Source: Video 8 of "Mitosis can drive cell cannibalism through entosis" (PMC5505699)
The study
The authors study entosis, a process in which one live epithelial cell comes to lie inside another (a 'cell-in-cell' structure), and ask what triggers it in human epithelial and cancer cell lines, using fixed and long-term live imaging.

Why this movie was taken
It is part of a survey of cancer cell lines grown attached to the dish under basal conditions. The cells are HCT116, a human colorectal cancer line; no knockdown or drug is mentioned for this movie. It is a single panel of differential interference contrast (DIC) images from widefield timelapse with a 20x objective, with no fluorescent marker, so grey levels show relief and not a specific molecule. Cells were kept at 37°C and 5% CO2. Images were taken every 8 min; the printed clock (hr:min) runs from 00:00 to 07:52. The numbers 1 (white) and 2 (yellow) in the first frame mark two cells to follow. No scale bar is visible in the frames seen.

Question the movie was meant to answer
How do the shape, position and mutual arrangement of cells 1 and 2 change over time in an untreated, attached culture?

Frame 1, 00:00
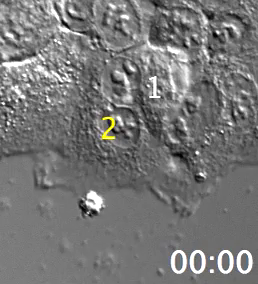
These HCT116 cells form an epithelial colony attached to the dish, and cells 1 and 2 lie near its free margin. Neighbours in such colonies are normally held together by E-cadherin junctions coupled to cortical actomyosin, while adhesion to the substrate keeps each cell spread. Entosis draws on the same machinery. In work on matrix-detached cells, cadherin contacts hold two live cells together, and Rho/ROCK-driven contractility helps the stiffer one push into its softer neighbour, ending up in a vacuole. Detachment removes the pull of the substrate, so the open question is what could create such a mechanical imbalance between cells that remain attached. This untreated culture lets the pair be followed without an imposed trigger.

For now the colony looks adherent and largely in interphase. Smooth oval nuclei with prominent nucleoli are visible around the labels, including the one beside label 2, and granular cytoplasm spreads thinly toward the margin, where cells extend flat, lamellipodium-like sheets over bare substrate. Neither labelled cell is rounded up, and no crescent-shaped host nucleus or clear vacuole marks one as already inside the other. Cell 1's borders are hard to trace among its crowded, probably partly overlapping neighbours, so which nucleus belongs to it remains uncertain.

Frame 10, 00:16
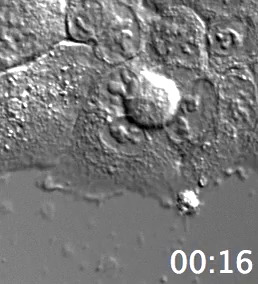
Cell 1 is withdrawing its spread edges and rounding up, most likely because it is entering mitosis. By 00:08 its outer border has drawn into a smooth arc, and by 00:16 it is a compact dome with steep relief all round. Thin strands at its rim are probably retraction fibres that keep it tethered. In mitotic cells, Cdk1 signalling dismantles most focal adhesions, while RhoA-driven cortical actomyosin and osmotic pressure make the cell round and stiff. The smooth, unblebbed outline argues against apoptosis, but no chromosomes are resolved, so mitosis remains an inference.

Cell 2 stays flat, with its nucleoli intact. The pair now differ sharply in shape, and probably in tension and adhesion, without experimental detachment. Cell 1 overlies or presses against cell 2's side, but nothing yet shows engulfment.

Two adjoining nuclei, one with several nucleoli beside cell 1 and one under label 2, keep their flat outlines as cell 1 rounds over their edge. Neither is therefore cell 1's, and both may belong to cell 2. Cell 1 may already have been leaving interphase at 00:00.

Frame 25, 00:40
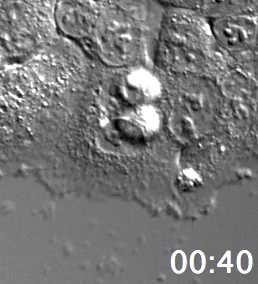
Cell 1 has divided, which confirms that its rounding was mitotic. It stays a single dome through 00:32, and by 00:40 a deep cleft separates two rounded daughters, so furrowing took less than one 8-min interval. Such speed fits anaphase and cytokinesis: in animal cells, falling Cdk1 activity lets the spindle direct RhoA to the equator, where an actomyosin ring constricts. A thin midbody bridge may still join the daughters, but none is resolved.

The division axis carries one daughter over the large flat nucleus beside label 2, hiding part of its nucleoli. That nucleus keeps its smooth outer rim and is not bent into a crescent, so the daughter more likely lies on top of or indents cell 2 than inside it. Both daughters are still compact and have not respread. They are probably still weakly attached and cortically tense, prolonging the mechanical mismatch with flat cell 2, whose margin continues to spread. Engulfment is not yet evident.

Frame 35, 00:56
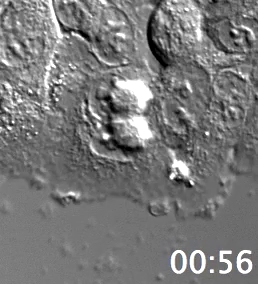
The daughters of cell 1 have finished furrowing but are slow to respread, so they remain tall, compact bodies on or against flat cell 2. The cleft persists at 00:48 and 00:56, and their smooth domes become more granular and uneven. This probably reflects cortical relaxation as RhoA activity redistributes after cytokinesis. In other cells, respreading requires rebuilt focal adhesions and Rac-driven protrusion; neither daughter yet shows a broad lamella, and their outlines narrow rather than widen.

The small knobs that show at the upper daughter's side by 00:56 are most likely nucleoli in cell 2's flat upper nucleus, which the dome had covered, and not blebs. The curved borders outside the daughters fit the rims of the same two flat nuclei seen before division. They are not evidence of an engulfing lip, and no closed vacuole is seen.

Just beyond the upper daughter, another cell draws its straight side into a steep, rounded dome. It is probably beginning mitotic rounding, although local retraction is possible. Meanwhile cell 2's margin keeps ruffling, so it remains attached and motile.

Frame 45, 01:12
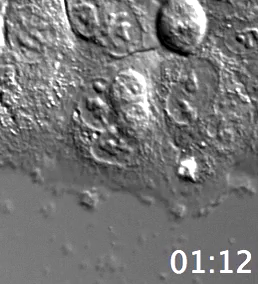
Cell 1's daughters lose height quickly while rebuilding interphase nuclei, and they are probably sinking into cell 2 rather than respreading. At 01:04 the cleft between them has largely closed into one elongated mound; by 01:12 the mound is much lower and shows two small round nuclei with nucleolus-like spots, apparently separated by a thin border. That border makes furrow regression less likely, but DIC cannot exclude it.

Cells that respread get wider as they flatten. This pair does not: at 01:12 its smooth oval outline covers somewhat less area than the two rounded daughters did at 00:48, and no lamella extends from it. Loss of relief without spreading fits cells becoming surrounded by cytoplasm of similar optical density, as expected during entotic entry. A continuous vacuole wall is not yet seen, so complete enclosure is not established.

The curved borders beside the daughters are the rims of two flat nuclei, probably cell 2's. The small round body within the upper one is most likely a nucleolus in a nuclear lobe.

The neighbour beyond them has become a smooth, nearly spherical dome, strengthening the case for mitotic entry.

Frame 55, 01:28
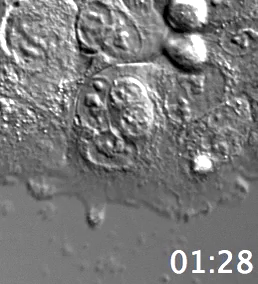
Cell 1's daughters now look enclosed by cell 2, so entosis after division is the best reading. Between 01:12 and 01:28 they go from a low mound to a smooth-edged oval body, with two nuclear areas still discernible. A smooth curved boundary and lens-shaped clear gap open along one flank by 01:20 and sharpen by 01:28, probably the wall and lumen of an entotic vacuole. Cell 2's granular cytoplasm wraps the other flank, and its nucleus or nuclei lie curved around the oval, within an outer border now traceable beyond them. The oval still does not widen, which supports sinking into cell 2 over respreading. DIC cannot prove complete closure, or whether the daughters share one vacuole.

Cell 2 keeps its spread margin, so the host stays attached. Its contact with the cell above straightens, perhaps under tension. The rounded neighbour has split into two domes by 01:20, confirming mitosis; neither daughter is visibly internalised.

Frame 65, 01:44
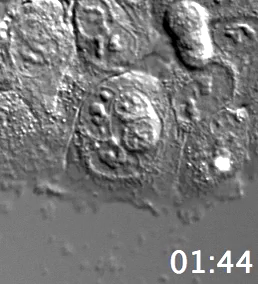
Cell 2 keeps cell 1's progeny in a sharply bounded compartment, which strengthens the case for entosis after division. The oval keeps its smooth wall and widens slightly, so the host is not visibly squeezing it smaller. By 01:44 its two rounded nuclear areas are more clearly separated by a thin border, favouring two daughters over one binucleate cell. The bright crescent along their outer flank persists and broadens, consistent with a vacuole wall or lumen, although DIC cannot show whether it is sealed.

Cell 2's border with the cell above bows outward from straight to domed, and the thin sheet between its nuclear region and the free margin shortens. Cell 2 is probably being bulged by its cargo or partly retracting; its persistent nucleoli argue against mitotic entry.

The neighbouring daughters' cleft fills between 01:36 and 01:44, leaving a tall, elongated mound that is still outside other cells. Cleft closure is therefore ordinary post-mitotic behaviour here and not itself evidence of entosis; the enclosing boundary is what distinguishes cell 1's daughters.

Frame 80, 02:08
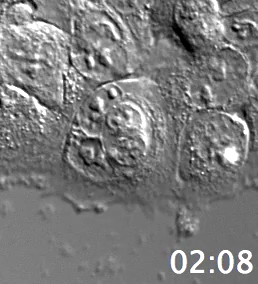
Cell 2 is holding cell 1's progeny in a stable compartment, with no sign of release or breakdown over these 24 min. The smooth crescent along their outer flank persists, and by 02:08 cell 2's granular cytoplasm lies in concentric arcs outside it, as expected if host cytoplasm surrounds an entotic vacuole. The partition between the daughters is sharp at 01:52 but harder to trace by 02:08, probably because they are shifting or overlapping; fusion cannot be inferred from DIC. Their textured nuclear areas give no clear sign of death.

Cell 2's nuclear region stays displaced to one side, and its lower lobe becomes angular, perhaps squeezed by the cargo, although it could be a separate compartment. Its ruffling margin remains spread, so the retraction suggested at 01:44 has not progressed.

The other daughter pair flattens without acquiring an enclosing wall. Beside cell 2, the neighbour carrying a refractile inclusion draws up into a rounder body, through local contraction or possibly early mitotic rounding.

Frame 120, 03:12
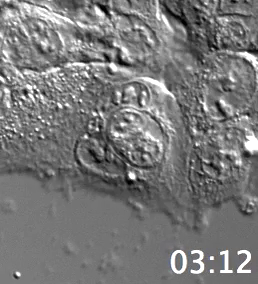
Cell 2 now holds cell 1's progeny in what looks like a mature, fully enclosed entotic vacuole. The oval rounds up, and from 02:40 a continuous smooth wall can be followed almost all the way around it. Rounding probably reflects tension in the vacuole wall and the inner cells' own cortex. A partition between two textured areas is visible again at 02:48, so two daughters sharing one vacuole is the likeliest arrangement. Neither shows clear shrinkage or breakdown.

The host nucleus yields to this cargo: its upper lobe, with prominent nucleoli, shifts from the vacuole's flank by 02:40 to a compact cap over it by 02:56, as expected when a stiff inclusion displaces a softer host's nucleus. The lower lobe keeps its own curved border, so it could be a second host nucleus or another compartment.

Cell 2 stays spread, but its border with the granular neighbour fades by 02:40, probably through overlap; fusion is unproven. The inclusion-bearing neighbour flattens again, arguing against the mitotic entry suggested at 02:08.

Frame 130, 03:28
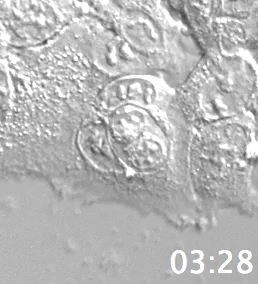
Cell 2 keeps cell 1's progeny in an intact vacuole, and its nuclear region is now moulded to them. The upper nuclear lobe widens by 03:28 from a compact cap into a broad crescent, its concave side following the vacuole wall. The lower compartment is flattened against the same wall. This is the classic look of an entotic host: the stiffer inclusion probably pushes nucleus and cytoplasm aside. Whether the host has one lobed nucleus or two remains unclear.

Inside, two rounded, textured bodies separate more distinctly at 03:20 and stay so at 03:28, strengthening the case for two daughters in one vacuole. Neither shrinks or fragments, so death has not visibly begun.

Above the host, the taut cell edge withdraws by 03:20, and a flat nucleus with two nucleoli becomes clear beneath or beside it. The overlying cell has probably retracted or slid away, though changed contrast also sharpens these borders. Cell 2's margin still ruffles, so carrying this cargo has not cost it attachment.

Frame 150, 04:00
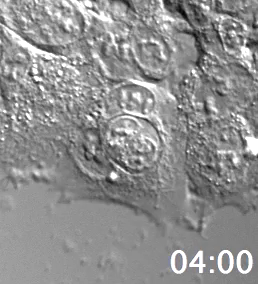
Cell 2's cargo is rounding up: between 03:28 and 04:00 the entotic compartment shortens from a slanted oval to nearly a circle, still inside a smooth, unbroken wall. Tension in the vacuole membrane and the inner cells' cortex probably drives this, with the daughters shifting into a more compact arrangement. Their two textured bodies now overlap, and a smoother zone lies between them and part of the wall, either vacuole lumen or clear inner-cell cytoplasm. The outline's area stays within about 5%, so this is a change of shape without measurable volume loss, and with no condensation or fragmentation death is not evident.

The host's upper nuclear lobe draws back from a broad crescent to a shorter oval by 04:00, so its deformation is partly reversible as the cargo's shape changes. The lower compartment's border softens, perhaps as it flattens or leaves focus.

Cell 2's ruffled margin becomes a smooth concave arc by 04:00, suggesting that protrusion has paused and contractile tension now pulls between remaining adhesions. Above, a neighbour's nucleus moves up against the host's border, crowding it further.

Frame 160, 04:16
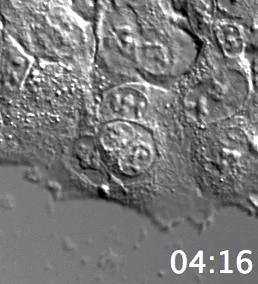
Cell 2 still holds cell 1's progeny in an intact vacuole, and the contents rearrange within a nearly unchanged wall. The two textured bodies that overlapped at 04:00 separate by 04:16 into distinct rounded profiles with sharp rims and nucleolus-like spots. They could be the daughters' nuclei, with the smoother area as inner-cell cytoplasm; no partition between cells is now resolved. Their persistent nuclear structure argues that the inner cells are still alive.

The host nucleus becomes a clear oval above the vacuole. The lower compartment shows an irregular dark-edged outline, most likely a large nucleolus of the kind seen there since about 02:00, which would make the compartment a second host nucleus.

Cell 2's pause in protrusion is brief: small ruffles appear beside the concave edge at 04:08, and a thin lamella is spreading there by 04:16. Meanwhile the granular neighbour pulls back its free margin, and a border between it and cell 2 reappears, favouring overlap over fusion as the reason it had faded.

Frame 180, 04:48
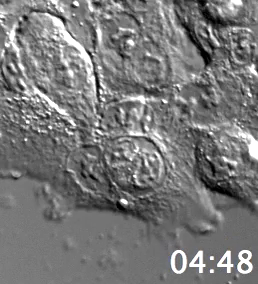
Cell 2's body moves outward with its intact vacuole. Between 04:16 and 04:48 the vacuole and the host nucleus shift together toward the free margin by about a quarter of the vacuole's diameter, so the cargo moves as part of the host. The margin itself advances only about half as far, so the load closes up on the cell's edge. The vacuole wall stays smooth and nearly circular, while the inner bodies lose their sharp separation and granular material becomes visible between them. They are probably turning or overlapping; neither condenses nor fragments, so death is still not evident.

The lower compartment gains a clear oval rim around nucleolus-like spots, favouring a second host nucleus.

Neighbours are contracting around the host. One becomes a steep-sided, elongated body with a rounded rear and an extension pointing toward the host. By 04:40 the inclusion-bearing neighbour on the other side draws into a taller mound, through contraction or possibly early mitotic rounding, leaving cell 2's lamella as a ruffling spur beside it.

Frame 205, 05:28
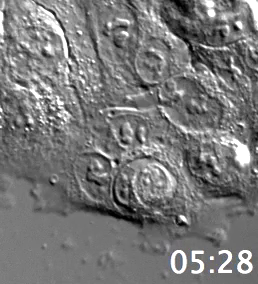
Cell 1's daughters stay separate inside cell 2's vacuole, but their arrangement becomes strikingly unequal. By 04:56 a thin straight partition divides them, each with nucleolus-like spots, which argues strongly against fusion. It blurs at 05:12, and from 05:20 one daughter is a compact, sharply rimmed sphere while its sibling's nuclear area is squeezed into a crescent along the wall. The rounder daughter is probably stiffer and indenting its sibling. It may even be starting to enter it, a second round of cell-in-cell formation, but simple overlap would look similar, and no closed inner vacuole is proven. The smooth zone beside it could be lumen or the sibling's cytoplasm. Rounding could also precede death, although its internal structure persists.

The host keeps two distinct nuclear profiles outside the vacuole, strengthening the binucleate reading. Its lamella broadens at 05:12, then partly retracts.

The elongated neighbour withdraws its pointed extension by 05:12 and rounds off away from the host.

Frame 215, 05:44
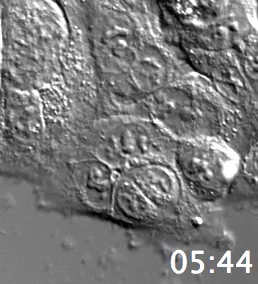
Cell 1's daughters go back to sharing the vacuole evenly, which argues against one invading the other. The compact sphere and squeezed crescent give way to overlapping curved borders at 05:36. By 05:44 two similar textured bodies, each with nucleolus-like spots, meet along a thin, straight partition. A straight interface fits roughly balanced cortical tension or pressure, so the inequality at 05:28 was more likely transient rounding, rotation or overlap than a second cell-in-cell event. Their retained structure and ability to rearrange suggest that both are still alive.

The lower compartment now looks angular, with a straight side along the vacuole and borders converging at a small ring-shaped vesicle. It may be a compressed second host nucleus, but a separate wedged cell is again possible, so the binucleate reading is less secure.

Cell 2 stays attached. The smooth gap beneath the neighbour above it largely closes by 05:36, probably as cell edges spread together. The inclusion-bearing neighbour becomes rounder with a more sharply curved outer edge, probably by contraction; mitotic entry is not evident.

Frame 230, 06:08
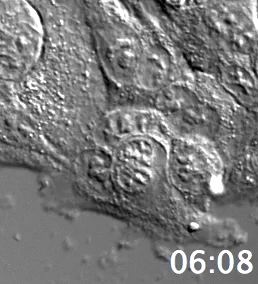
Cell 2's body pulls back from the free margin and its cargo changes abruptly. Between 05:44 and 06:00 the vacuole shifts inward by about a third of its length, while the free margin retreats only slightly. The host's upper nucleus is squeezed into a band between the arriving cargo and the border above. Probably host contraction drives the move, although pushing by neighbours would look similar.

Inside, the daughters' straight partition is lost at 05:52 and their relief steepens; by 06:00 one is a compact sphere overlapping its sibling. By 06:08 they form a coarse-textured oval, and a smooth zone opens beside it under the host's arched border. That border no longer visibly closes around them, but runs down along the inclusion-bearing neighbour.

The simplest reading is that the inner cells have contracted, leaving clear lumen, with the lower wall out of focus. An opening vacuole is also possible: release of live inner cells is known in entosis, but no daughter has left here. Contraction could be early death, though neither daughter visibly fragments. The lower compartment loses its straight wall and ring-shaped vesicle, so the separate wedged cell suggested at 05:44 is less certain.

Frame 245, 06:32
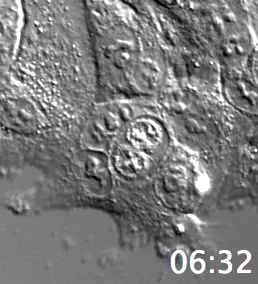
Cell 2 keeps both of cell 1's daughters, and their bodies become steadily coarser. By 06:16 the single textured oval resolves into two rounded bodies. They stay distinct and keep about the same size, and by 06:32 they are strongly granular with steep rims, especially the one beneath the host's arched border; its relief is about half as strong again as at 05:44. This could be early death: in entosis, lysosomes often fuse with the vacuole and the inner cell is degraded. But these bodies may be only nuclei within smoother inner-cell cytoplasm, and neither fragments, so death is unproven.

The smooth zone narrows to a crescent as the arch curves more closely around the upper body. With no daughter moving out, the possibility of release raised at 06:08 weakens, although the marginward wall remains untraceable. The host's upper nucleus recovers from a squeezed band to a broader profile beside the arch, so pressure on it has probably eased.

Cell 2's side of the colony extends a thin, ribbed lamella at 06:16, then pulls it into a concave edge with short strands by 06:32, probably retraction fibres at remaining adhesions.

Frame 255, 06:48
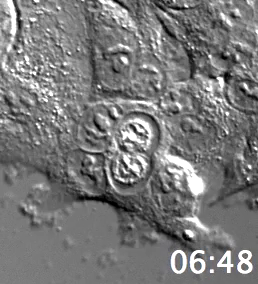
Cell 2 still has both of cell 1's daughters enclosed, and a clear space now separates much of the enclosing wall from their coarse bodies. At 06:40 the smooth zone extends around the marginward body, and by 06:48 a sharp wall can be followed around most of the pair, pinched at a waist between them. An opening of the vacuole, considered at 06:08, is therefore unlikely.

The coarse bodies do not shrink further in this interval, while the outline around them has grown by roughly a tenth since 06:16. The compartment is thus probably expanding around them, as a filling lumen would. If the bodies are whole cells, they have contracted compared with 05:44, when the daughters filled the compartment, which could be the start of entotic death. They could instead be altered nuclei inside clear inner-cell cytoplasm, with the waist marking the boundary between two cells. A waist could also mean two adjoining vacuoles. Neither body fragments, so death is suspected, not established.

The host's upper nucleus becomes a well-defined oval. Its free margin pulls into a tauter oblique edge as the inclusion-bearing neighbour draws up steeply, probably through contraction.

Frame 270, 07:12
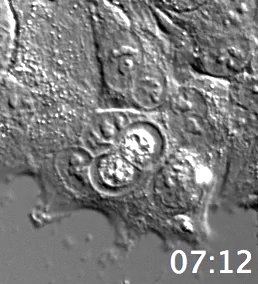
Cell 1's daughters remain two separate bodies inside cell 2, and the enclosed pair turns without escaping. Between 06:48 and 07:12 the marginward daughter swings toward the host's lower compartment, tilting the pair's axis by about 25°. A thin, straight partition appears by 07:04 and sharpens by 07:12, extending past the coarse bodies into the smooth zone. It could be the membranes of two inner cells whose clear cytoplasm surrounds the bodies, or a septum of host cytoplasm between two adjoining vacuoles. Size leans the other way from nuclei: each body covers about four-fifths of the area of a rounded daughter just after cleavage, and more than the nuclear profiles seen at 04:16. Whole, rounded inner cells in partly fluid-filled compartments are therefore at least as likely. Neither fragments; their coarse texture could still be an early sign of damage.

The rotation shifts the load on the host: the lower compartment is indented where the marginward daughter presses, while the upper nucleus lies between the vacuole and a taut border above. The inclusion-bearing neighbour relaxes and its nucleus becomes visible, arguing again against mitotic entry. Cell 2's margin draws into scalloped arcs between anchored points, probably contractile tension between remaining adhesions.

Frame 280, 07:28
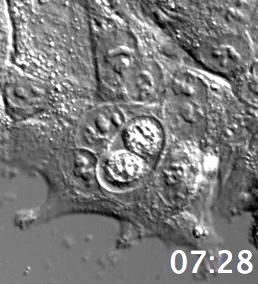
Cell 1's daughters stay trapped in cell 2, but their coarse bodies change position within the enclosure. At 07:12 the upper body had a smooth crescent on its outer side. By 07:20 it lies close to that wall, and clear space has opened on the opposite side, next to the host nucleus. By 07:28 the enclosing wall tapers like a teardrop around it. The partition no longer reaches visibly into the smooth zone. This free shifting fits rounded cells moving in vacuole fluid, although nuclei moving within clear cytoplasm would look similar. The bodies broaden rather than shrink, and each now covers about the area of a daughter just after cleavage, which also favours whole cells. Both are strongly granular, with steep rims, which could signal early degeneration, but neither fragments.

The host looks healthier than its cargo: its upper nucleus rounds into a broad oval with prominent nucleoli, probably as local pressure eases. Its lamella spreads between anchored tips, partly filling the scallops. The inclusion-bearing neighbour flattens too, so its contraction was reversible.

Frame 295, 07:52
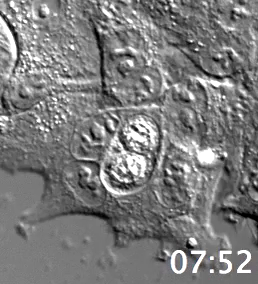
Cell 2 ends the movie with both of cell 1's daughters inside one smooth outline. Its pinched waist relaxes from a teardrop into a continuous oval by 07:52, although DIC cannot tell one vacuole from two pressed together. Granular material appears between the bodies and the host's upper nucleus, where the space was clear at 07:28. It could be inner-cell cytoplasm or blebs, debris in the lumen, or host cytoplasm, so it does not settle what the coarse bodies are. At about the size of the daughters just after cleavage, they are more likely whole cells than nuclei. Their coarse texture may signal damage, but neither fragments, so their fate is unresolved.

The lower compartment regains a full oval nuclear outline with nucleoli, making a second host nucleus likelier than a wedged cell. The host stays spread between its anchored tips.

Overall, cell 1 rounded and divided before its daughters appeared enclosed near 01:28, and they remained inside for over six hours without detachment of the host. That order fits mitotic rounding and de-adhesion creating the mechanical imbalance for entosis, as described in other adherent cultures (PMC9102690), but one unperturbed example cannot prove causation, especially since the other daughter pair was not seen to be internalised.

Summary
In this attached HCT116 colony, a dividing cell's progeny ended up inside a neighbour that stayed spread. Cell 1 rounded up by 00:16, as mitotic cells do when they loosen adhesions and stiffen their actomyosin cortex, and it had cleaved in two by 00:40. Its daughters stayed compact against flat cell 2, then lost height by 01:12 without widening, which fits sinking into cell 2 better than respreading. By 01:28 they lay within a smooth boundary, with cell 2's cytoplasm and nuclear profiles around them. By 02:40–02:56 the wall was traceable almost all the way round, as expected for an entotic vacuole.

The inner cells rounded, turned and rearranged, and a partition between them reappeared at 04:56, 05:44 and 07:12. Between 05:44 and 06:08 the vacuole shifted away from the free margin, the inner bodies contracted and coarsened, and a clear space opened beside them; an apparent opening was not followed by escape. The host's upper nucleus was flattened and later recovered, while its margin alternated between ruffling and contraction. At 07:52 both inner bodies were still enclosed, coarse but unfragmented, so their fate is unknown.

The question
The movie answers the question clearly for the order of shapes and positions, and partly for mechanism. Cell 1 goes from flat (00:00) to rounded (00:16), divided (00:40) and apparently enclosed by cell 2 (01:28), and its progeny remain inside until 07:52. Cell 2 stays attached and spread, and its nuclear profiles shift around the cargo (02:56–04:00). Entosis can therefore follow division without detachment of the host, which fits mitotic rounding and de-adhesion as a trigger, as described in other adherent cells (PMC9102690). One untreated example cannot show causation. DIC resolves neither the moment of closure nor a vacuole membrane, and one versus two compartments is not settled.

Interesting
1. Cell 2 may be binucleate. Two adjacent nuclear profiles are visible at 00:00 and again at 07:52; if both are cell 2's, its binucleation preceded engulfment. Binucleate cells might be larger, softer hosts. Confidence is moderate; membrane and histone markers, with host ploidy scored across many events, would test it.

2. A neighbouring cell divided by 01:20, yet its daughters flattened without visible enclosure. Rounding may therefore be insufficient, with the neighbour's softness or cadherin contact also deciding the outcome. I am confident of the contrast, not its cause. Stiffness mapping, E-cadherin imaging and mitotic arrest in mixed cultures could separate these.

3. The inner bodies became coarse and steeply rimmed from about 06:08 while the host's nuclei kept clear nucleoli. The enclosing outline grew by roughly 40% in area from 04:16 to 07:52, and the coarse bodies ended about as large as the daughters just after cleavage, so they are more likely whole cells in an expanding lumen than altered nuclei. This could be early degeneration. Confidence in the texture change is high, in their identity moderate, in death low. Longer imaging with LC3, a lysosomal marker and a nuclear reporter would distinguish these.

